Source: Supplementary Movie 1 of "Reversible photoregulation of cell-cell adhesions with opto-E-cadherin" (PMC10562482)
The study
The authors insert a blue-light-responsive LOV2 domain beside a calcium-binding site of human E-cadherin, a cell-cell adhesion protein. The design is meant to let the protein bind calcium in the dark and to disturb that binding under blue light. They put it into MDA-MB-231 human breast cancer cells, which have only weak cell-cell adhesions of their own, and test how the cells behave in the dark and under blue light.

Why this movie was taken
It is the dark condition of a wound healing assay; a companion movie shows blue light. A confluent layer of cells stably expressing the construct was grown overnight in the dark, scratched with a pipette tip, washed and equilibrated for 1 h. Transmitted-light images (called bright field in the paper), greyscale, no fluorescent marker shown; a 514 nm long-pass filter kept blue light out. Single panel: cell layer above and below, open wound between. One frame every 10 min for 16 h; clock at top left, 0 to 960 min. Scale bar 100 µm.

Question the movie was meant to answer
How do the cells and the two wound edges behave over time when the cells are kept in the dark?

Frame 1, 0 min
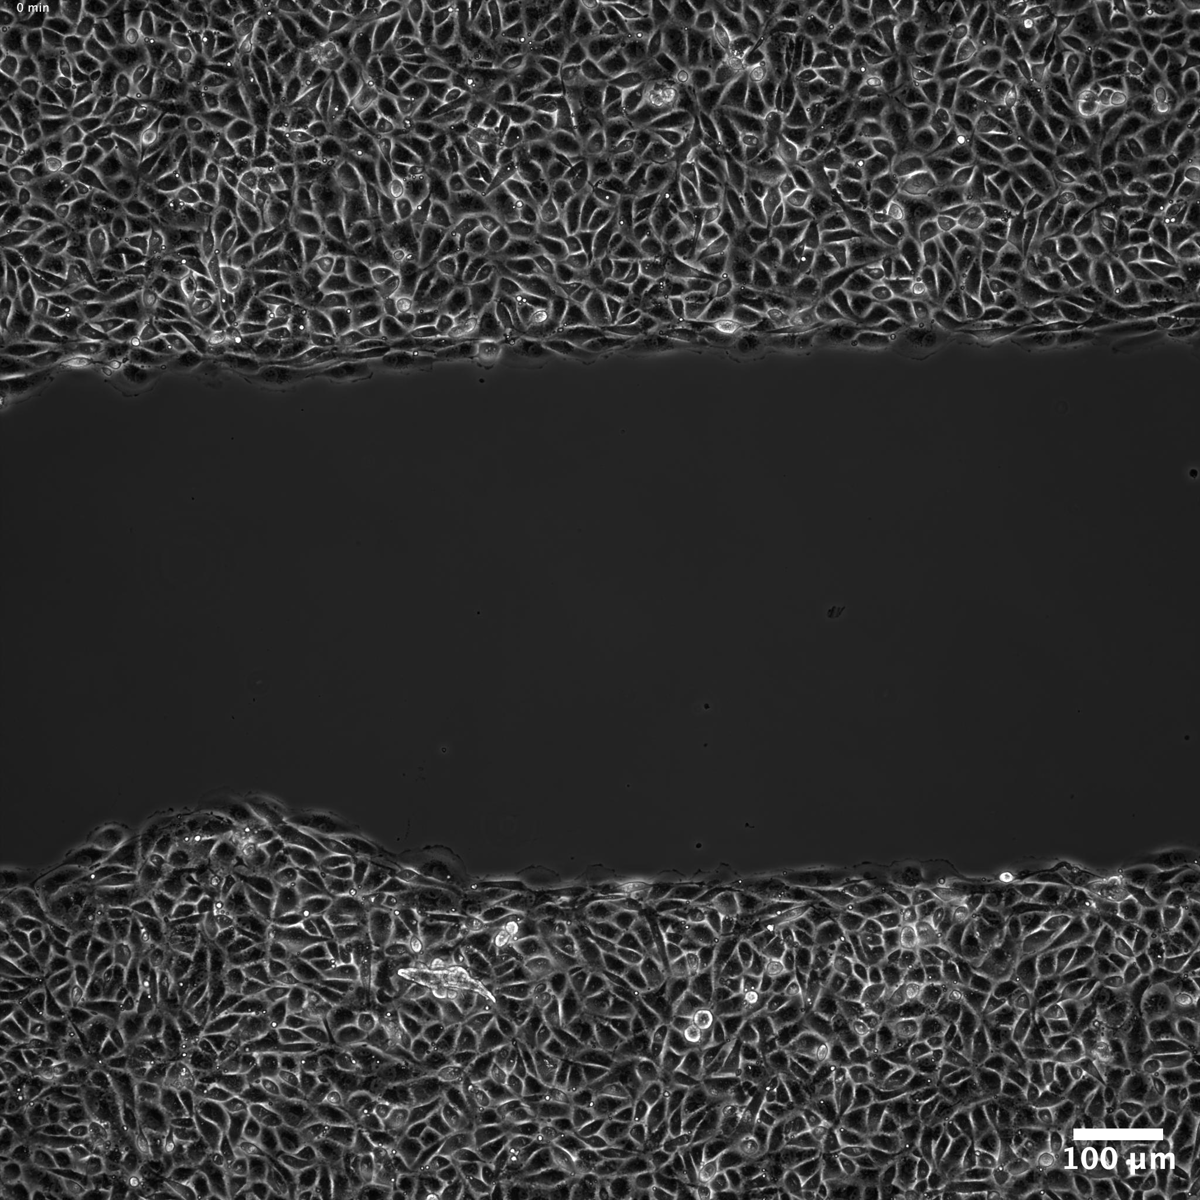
These MDA-MB-231 breast cancer cells have weak adhesions of their own, so the engineered E-cadherin is meant to supply what holds the layer together. In ordinary E-cadherin, calcium stiffens the extracellular domains so that they can bind partners on neighbouring cells, while catenins link the cytoplasmic tail to actin. In the dark, LOV2 should leave calcium binding intact. The test is whether the cells then cross the wound as a connected sheet, with edge cells pulling on followers, or detach and migrate singly, as weakly adherent cells tend to do.

About an hour after scratching, both layers are confluent and the gap, roughly 570 µm wide at mid-field, is free of cells. Interior cells are tightly packed and polygonal to short-spindle in shape, which fits cohesion, though crowding alone could produce it and junctions are not labelled. The wound response has already begun: cells in the first row or two lie stretched along the cut, and some, most clearly on the lower side, spread thin, flat lamellipodia onto the bare substrate. The stretching could reflect tension along the margin or deformation by the tip. No cell has left either edge. A few round, phase-bright cells are probably dividing or dying; one still frame cannot tell which.

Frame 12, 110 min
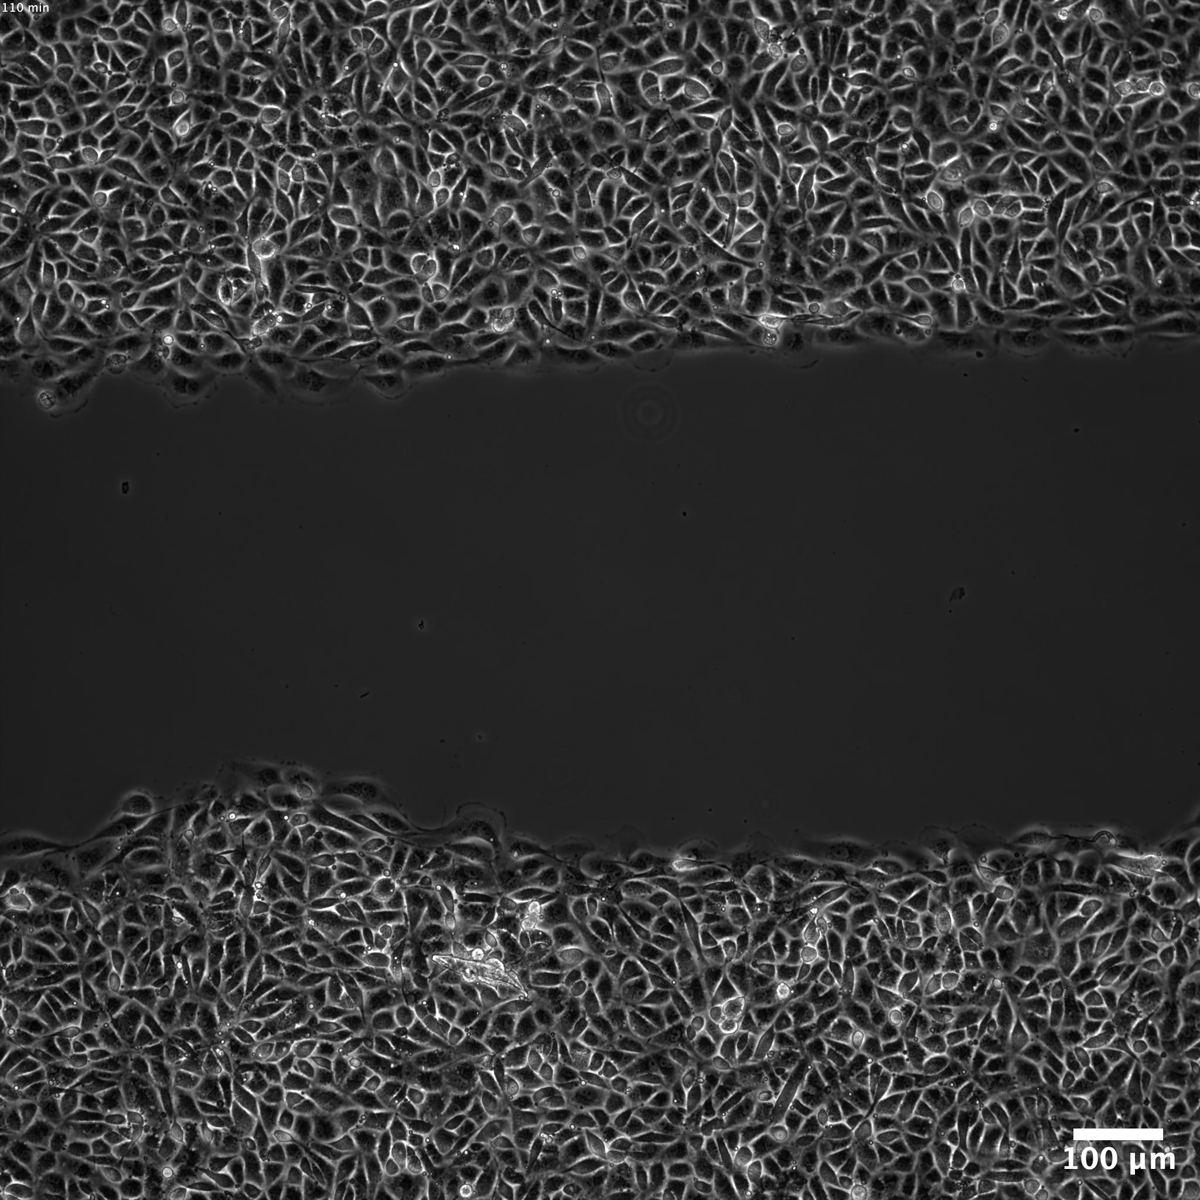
Both edges have begun to advance slowly while staying attached to the cells behind them. The gap has narrowed by about 40 µm at mid-field, or roughly 10 µm per hour per edge. Front-row cells are turning their protrusive activity toward the open substrate: many that lay flattened along the cut are now plumper, with broad lamellipodia reaching into the gap, making the margins scalloped. Actin polymerization probably drives these protrusions, with new substrate adhesions giving traction. Along parts of the upper edge, cells remain stretched parallel to the wound, so the response is uneven.

No cell has visibly detached, which fits adhesion between leaders and followers, but it is too early to exclude later single-cell escape. Interior cells largely keep their neighbours and packing; the sideways shift shared by both layers is field drift, not streaming. The most conspicuous bright, rounded pair behind the lower edge stays rounded for the whole interval; one of its cells dims a little, but neither spreads. Daughters of a division often respread sooner, so these cells may be unhealthy or dying, though slow respreading remains possible.

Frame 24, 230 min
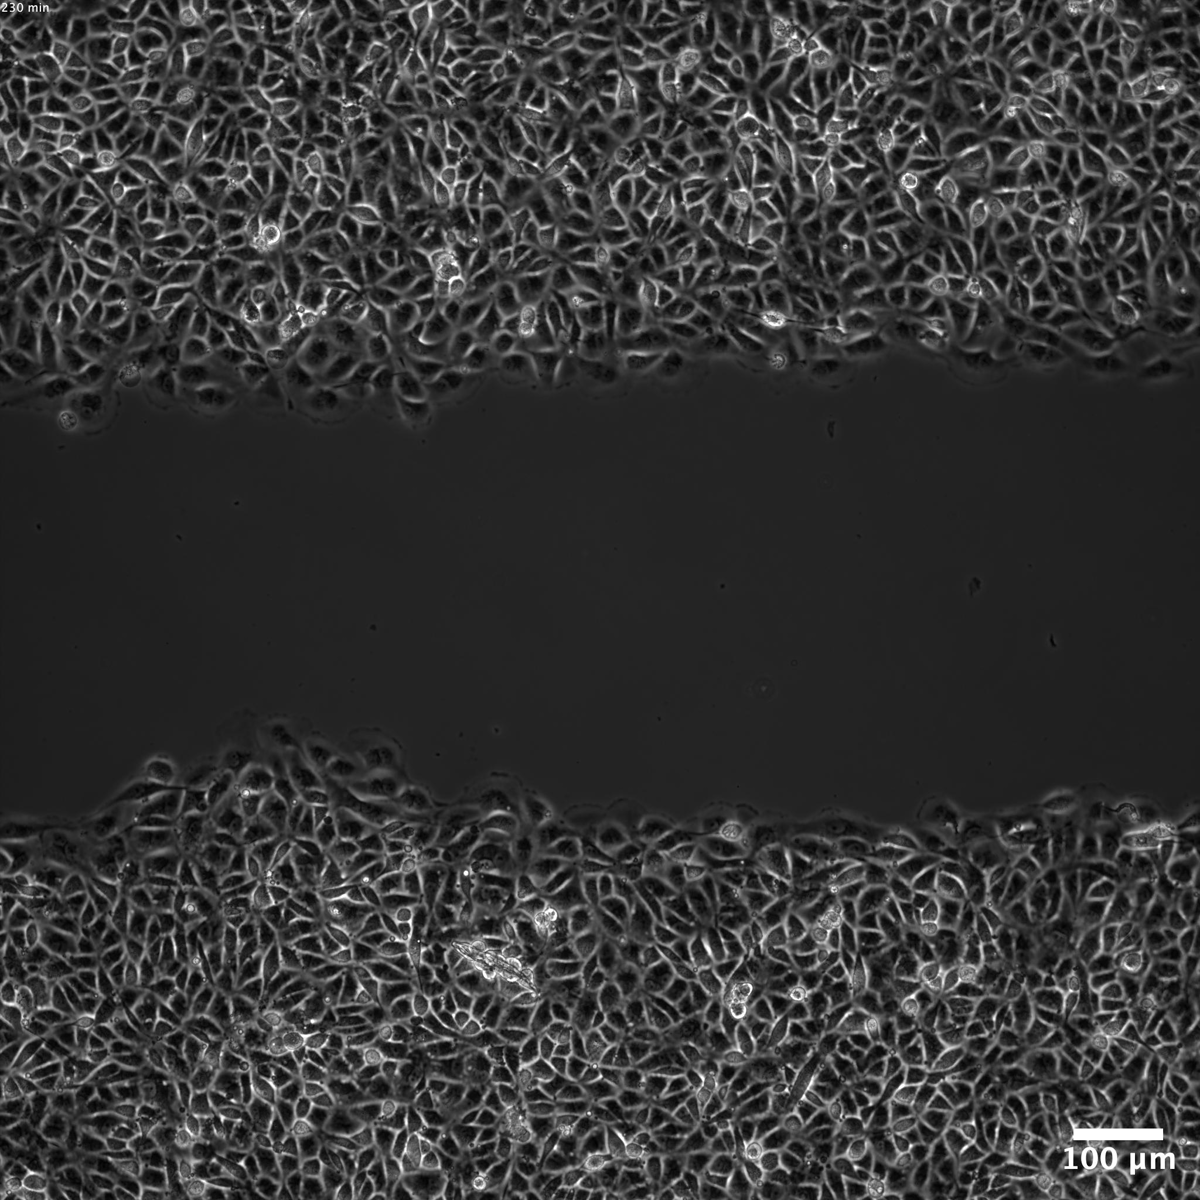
Both edges are now advancing as connected fronts, slightly faster than before. The gap has closed by about another 60 µm at mid-field, or roughly 15 µm per hour per edge, and no cell has broken away. Many upper-edge cells that lay parallel to the cut have rounded out or turned toward the gap, and they extend broad, thin lamellipodia, so the slow start was probably the time these cells needed to repolarize and gain traction.

Behind the upper margin, several cells look larger and less crowded than those deeper in, as expected if leaders pull on followers through cadherin junctions. Release of crowding into free space could look the same. On the lower side, the multicellular bulge has moved forward while keeping its connection to the layer. Its front cells are more loosely arranged, but still touch neighbours. Deeper cells stay densely packed, so spreading and migration near the margin, rather than movement throughout the layer, probably account for most of the closure so far.

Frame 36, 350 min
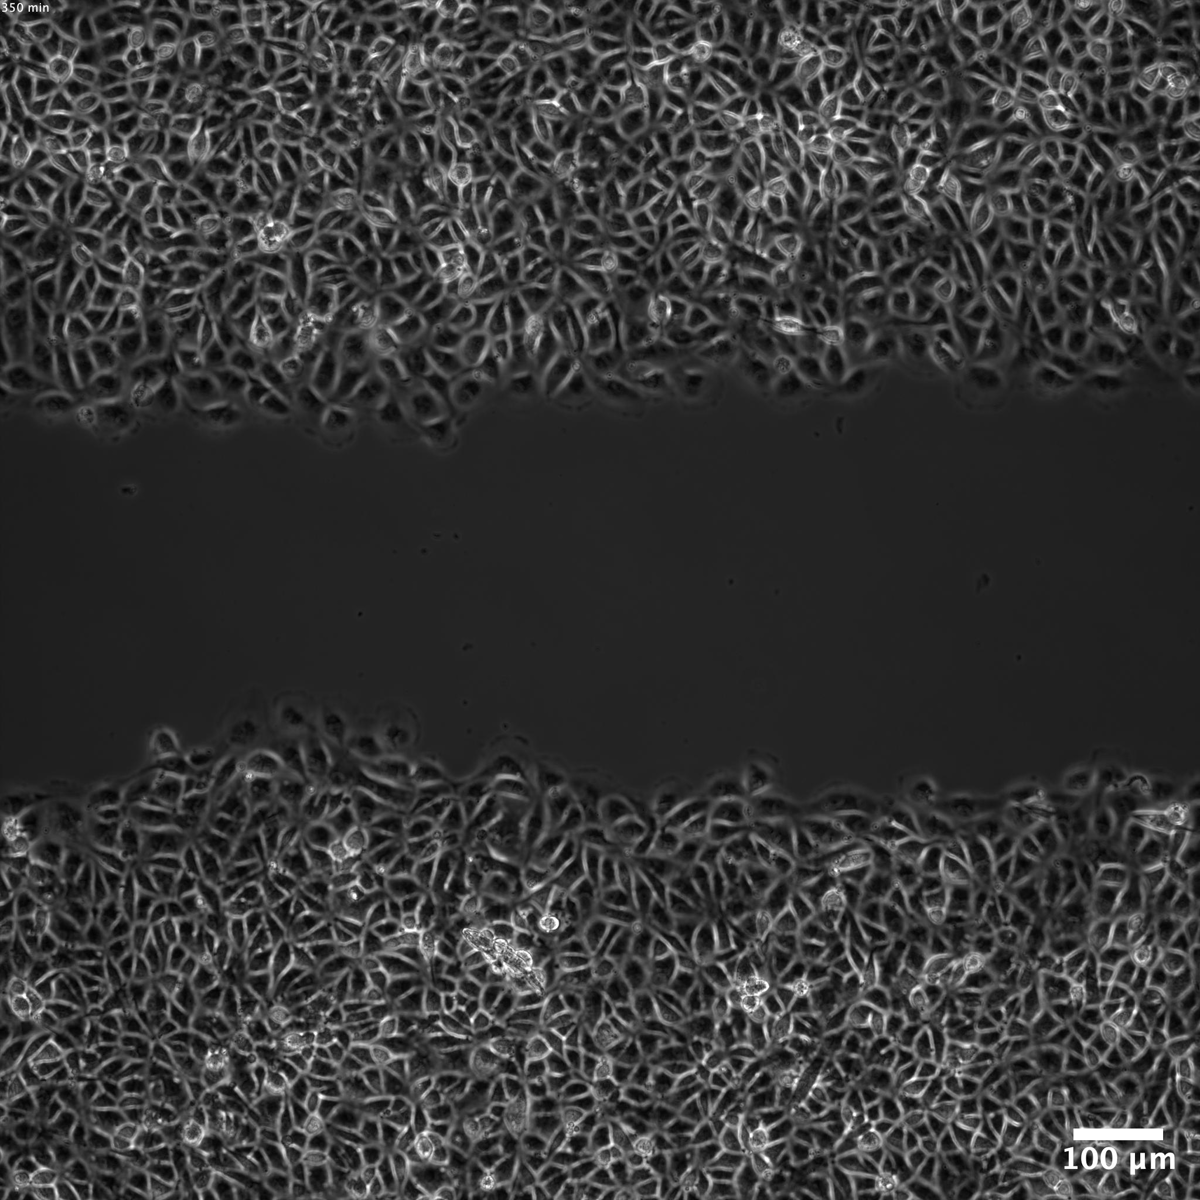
Both fronts are still advancing as connected layers, now at a steady pace rather than accelerating. The gap narrows by about another 50 µm at mid-field, or roughly 12 µm per hour per edge, similar to before. Front-row cells keep thin lamellipodia spread over the bare substrate, so leader traction probably sustains the movement. The lower bulge persists without outrunning the rest of its margin. Its foremost cells are flat and well spaced, but their broad, thin edges still seem to reach neighbours, and no cell is clearly free in the gap.

Followers move too, and the movement fades with depth. After allowing for field drift, cells just behind the margins shift 20–25 µm toward the wound, cells about 150 µm back roughly 10 µm, and the textured patch, about 200 µm behind the lower margin, roughly 7 µm. This gradient fits pulling through cell–cell junctions, presumably by the engineered cadherin with calcium bound, but relief of crowding could also push cells outward. It refines the earlier view: in the lower layer, where cells 200 µm back had hardly moved, they now do.

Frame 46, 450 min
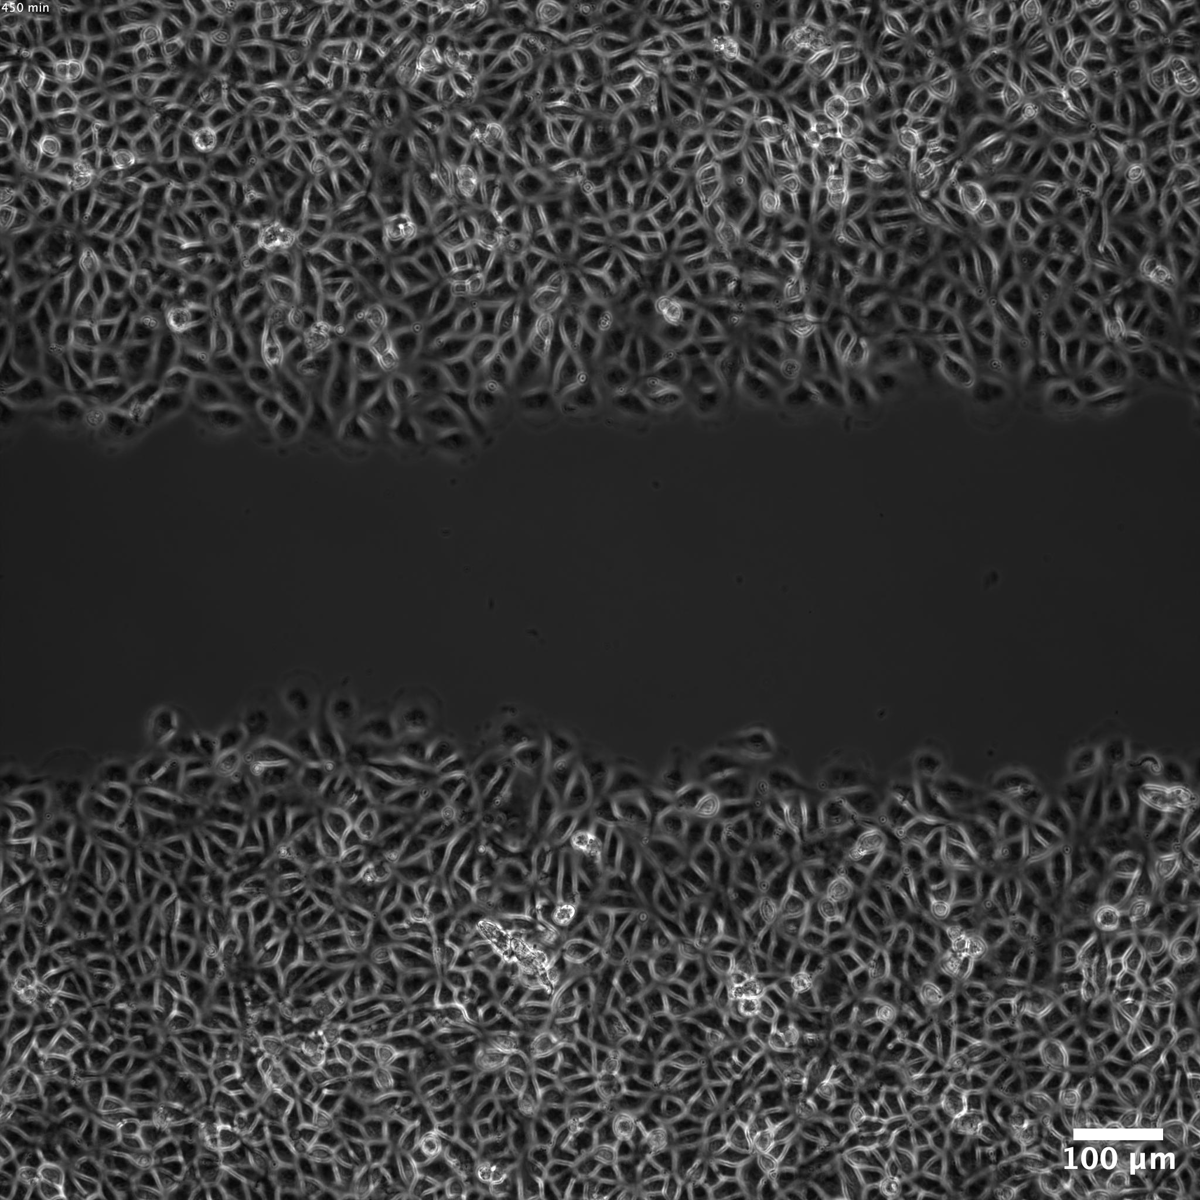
Both margins keep closing the gap as connected fronts at an unchanged pace, narrowing it by about another 40 µm averaged along the wound (roughly 12 µm per hour per edge). One lower-edge leader puts cohesion to the test: it pushes tens of µm into the open space and lengthens sideways, yet a thin rear process still seems to tie it to the row behind. Its rear contact probably holds while its front pulls, as a calcium-bound cadherin junction would allow, although slow tail retraction could look similar in unlabelled cells.

The bulge's foremost cells move no faster than the neighbouring margin, so they are not escaping. In the lower layer, cells within about 70 µm of the margin shift roughly 15–20 µm toward the wound, while cells about 200 µm back shift about 8 µm and the textured patch, slightly deeper, only 3–4 µm after drift correction. Forward movement therefore still fades with depth. A follower rounds up and then looks two-lobed, probably dividing, though blebbing death is possible.

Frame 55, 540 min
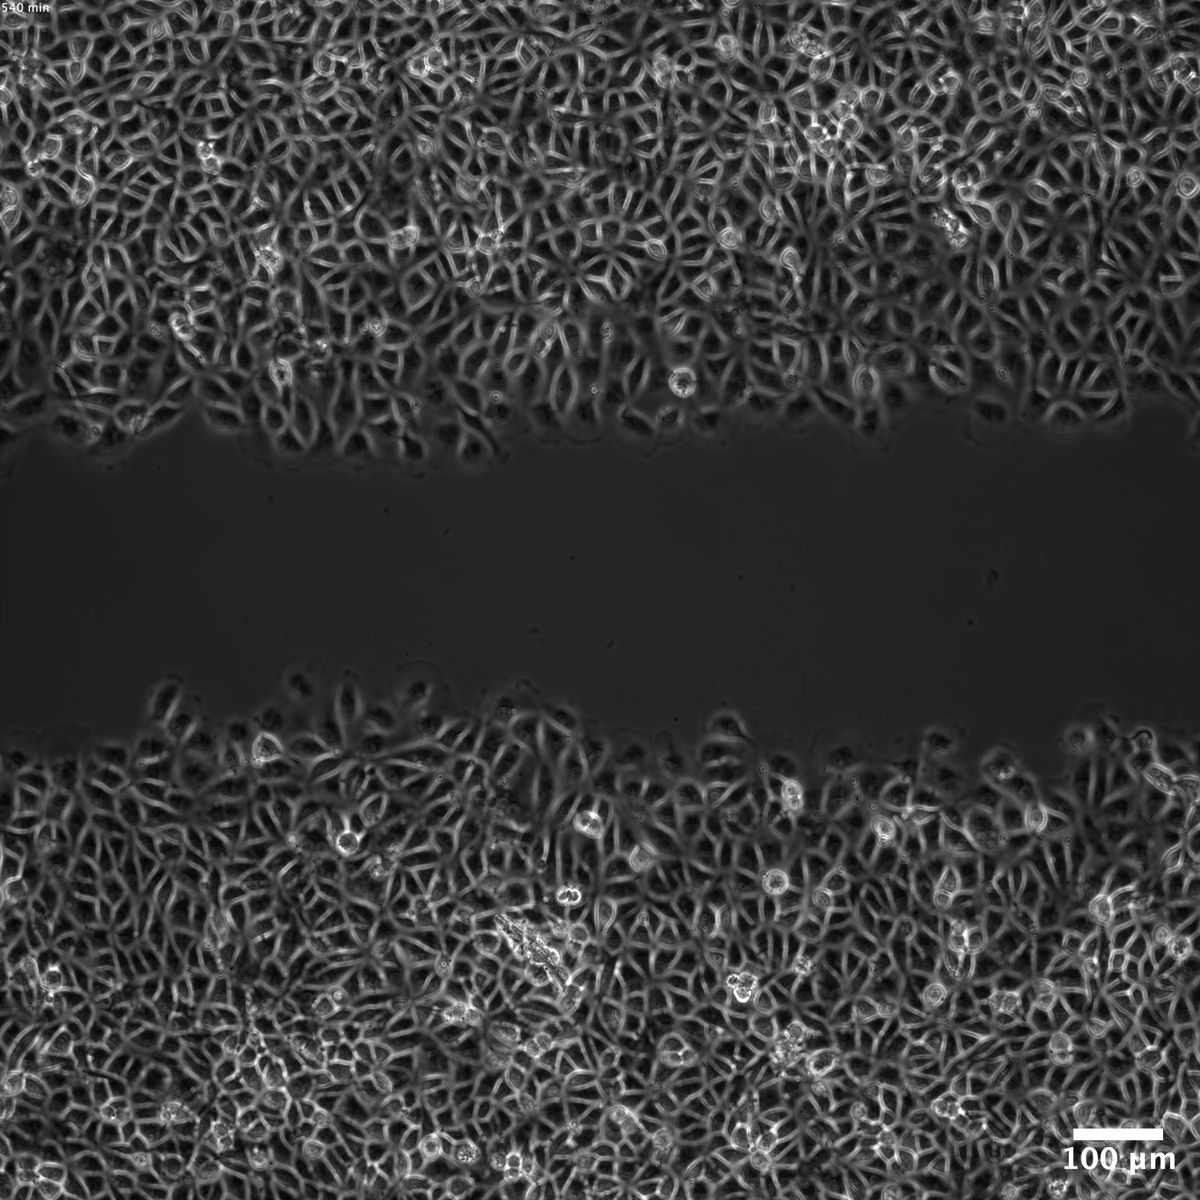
Both fronts keep closing as connected sheets at the same pace, narrowing the gap by about another 40 µm averaged along the wound (roughly 13 µm per hour per edge), and by about 50 µm at mid-field. The lower-edge leader that had seemed most likely to escape did not: it drew in its sideways process, moved along the margin toward its attached side and rounded into a dome with a lamellipodium facing the gap, while neighbours filled in beside it. Its rear contact probably held, as expected if calcium-bound cadherin links it to followers, although repolarization alone could also produce this turn.

Followers within about 100 µm of the lower margin shift roughly 11–18 µm toward the wound, while the textured patch deeper in gains only 3–4 µm. Pulling or decompression therefore still fades with depth.

The follower that became two-lobed keeps two distinct, refractile lobes for the full 90 min, so it may be a pair of daughters slow to respread or a dying cell. A smaller bright cell deeper in has been refractile for about five hours, which points more to death. Another cell rounds up within about 10 min, probably entering mitosis, so proliferation may add a little to the sheet.

